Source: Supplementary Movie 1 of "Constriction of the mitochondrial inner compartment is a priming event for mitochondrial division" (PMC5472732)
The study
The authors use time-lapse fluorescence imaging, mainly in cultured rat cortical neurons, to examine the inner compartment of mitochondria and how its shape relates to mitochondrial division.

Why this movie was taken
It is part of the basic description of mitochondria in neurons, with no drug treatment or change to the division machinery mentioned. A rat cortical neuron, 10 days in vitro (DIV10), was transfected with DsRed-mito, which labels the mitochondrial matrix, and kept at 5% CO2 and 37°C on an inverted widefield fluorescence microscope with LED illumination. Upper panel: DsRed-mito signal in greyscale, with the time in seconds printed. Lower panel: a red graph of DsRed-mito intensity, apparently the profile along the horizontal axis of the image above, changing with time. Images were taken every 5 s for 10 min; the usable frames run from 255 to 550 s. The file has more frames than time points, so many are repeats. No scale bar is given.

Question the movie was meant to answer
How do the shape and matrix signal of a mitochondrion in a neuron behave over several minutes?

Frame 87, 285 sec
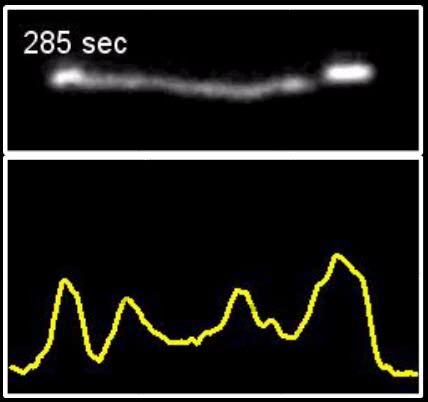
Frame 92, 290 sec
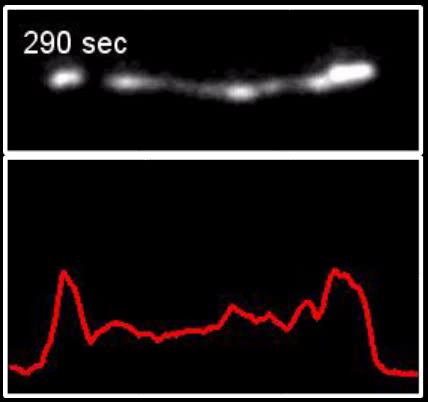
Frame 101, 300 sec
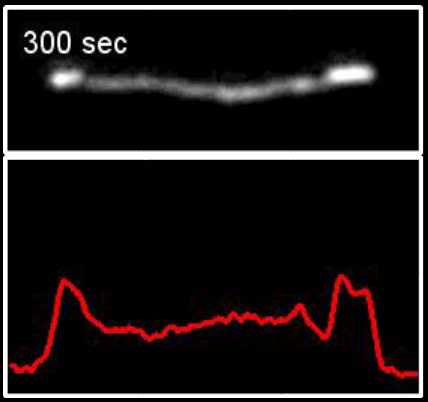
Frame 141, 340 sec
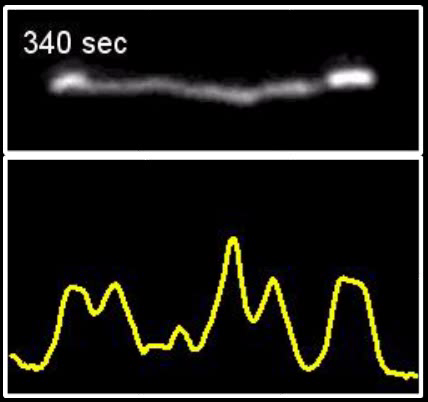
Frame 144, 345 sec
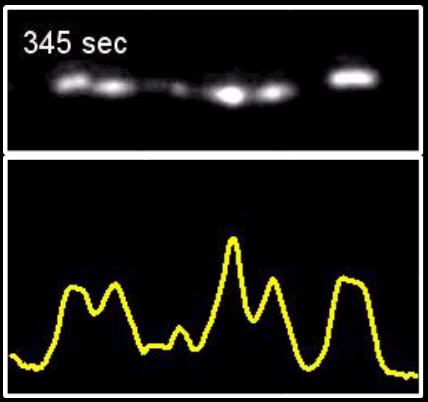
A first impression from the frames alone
Spontaneous, fast, reversible multi-site constriction of the matrix compartment without lasting division. Seen: in an untreated neuron the even shaft becomes beads and necks between consecutive 5 s images, once at 290 s and again at 345 s. It returns to a continuous tube in about 5-10 s the first time and 20-35 s the second. Beads brighten as necks dim, so matrix marker is redistributed along the tube rather than lost. Inference: the inner compartment can pinch at several places at once as a state distinct from division, probably through swelling or raised inner-membrane tension. Established: calcium entry or mechanical stress can bead mitochondria in other systems; neither is measured here. The authors' altered trace style suggests they also mark these episodes, so they are likely central to the study rather than overlooked.

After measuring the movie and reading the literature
Neuron mitochondrion briefly beads, then smooths again
In one untreated nerve cell, the inside of one long mitochondrion twice broke up into beads within a 5-second step and then rejoined, which is exactly the effect the source paper was written to report.

First, what cannot be tested. The outer membrane, calcium, potassium and continuity across the necks were not recorded in this movie, and there is one mitochondrion in one untreated neuron. Cause and exact compartment are therefore inferred.

The observation holds, 2 of 2 episodes. Mitochondria are double-walled tubes; the dye fills the innermost space. In quiet frames up to 340 s the signal along the shaft varies by 11-16%. It jumps to 36% at 290 s and is 17% at 295 s. It jumps to 46% at 345 s, reaches 70% at 350 s and returns to 16% by 380 s (the graph leads the image by one time point). In episode 2 the main bead rises to 202 from a quiet maximum of 64-80. Total signal changes by about 5%, so dye is moved and not lost. The short neighbour keeps its width during episode 2 while the bead widens from 14-15 to 23 pixels, which speaks against a focus shift; in episode 1 that test is spoiled by overlap with the long tip. Two bead sites and one neck recur.

Three measurements limit the first reader's wording. Episode 1 is one time point. After episode 2 the tube re-joins but stays less even and brighter at the former bead. A gap at x about 152 then deepens and the mitochondrion separates at about 510-515 s, so division is absent only within frames 87-189; the authors mark it at 465 s.

Matrix beading appears in 3 of 3 other movies and recovery in 2 of 3, all with dominant-negative Drp1. In Movie 3 the outer-membrane trace beads too, so the event is not always confined to the inner compartment.

The interpretation is partly supported. That beading is a state separable from completed division is supported by this movie and the paper. Pinching of the inner compartment alone is supported by other cells in the paper, not by this movie. Swelling fits the reduced bulging under paxilline, but paxilline alone did not lower the probability of beading. Calcium rises around the event in a control neuron, and blocking its entry lowers the probability without abolishing it.

None of it is new. The title card reads 'CoMIC in neuron', the text cites this movie for spontaneous reversible beading, and Fig. 1a-b shows this mitochondrion, plots both episodes and marks the division. A later review treats such beading as a general behaviour. The finding is sound, and it is the paper's own main result.

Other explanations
1. Focus or out-of-plane motion: about 2%. Against: short mitochondrion's width is steady through episode 2 while the bead widens and brightens; total within 5%. Its trace peak is 94-100 in episode 2 but 119 in episode 1, where the tip overlaps it, so the test is clean for 1 of 2 episodes. No volume recording exists of this mitochondrion.
2. Both membranes divide and re-fuse: about 5%. Against: several sites re-join at once within 5-35 s; continuous outer membrane in Fig. 4 examples. Cannot be excluded here.
3. Beading of the neurite: about 2%. Against: GFP unchanged, shown for episode 2 only.
4. Light stress as a contributor to a real event: about 15%. The paper names photo-damage as a cause of similar shapes. Against: both episodes recover under continued imaging. No light-dose test in the movies.
5. Repeated or spliced frames: about 1%. Five file frames per time point and a one-point graph lead shift the graph but cannot make beads in the image.

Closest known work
PMC5472732 (source; opened): same mitochondrion, same two episodes, same reading, plus later division. Nothing in the finding is left as new.
PMC13627768 (pearling review; passages opened): same rapid reversible beading with continuous contour, first noted in 1915; differs in being a review and in calling a route from beading to division unproven.
PMC9410301 (Aspergillus; search result only, not opened): spontaneous transient constrictions without the Drp1 homologue or its receptor; other organism and stimulus.
PMC4802380 (search result only, not opened): redox signals with shortening and re-elongation of neuronal mitochondria; not beading.

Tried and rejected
Loss of signal during beading: none found; sum +5%. Lasting transfer to the short mitochondrion after contact: its sum is 5,344 at 290 s, 4,150-4,570 while the tip overlaps the window, and about 4,000-4,150 after withdrawal, so no lasting gain. Outer-membrane test in Movie 3: matrix row-sum CV 0.43 to 0.61, outer membrane 0.33 to 0.37 within its quiet range 0.33-0.41; with saturated rows and a sloping tube it does not settle the matter, as the printed outer-membrane trace does bead. Division at an earlier neck (x=151-157 against 144-152): not used as evidence, since it is one case, there are several necks, and a dip at about x=141-148 was present beforehand.

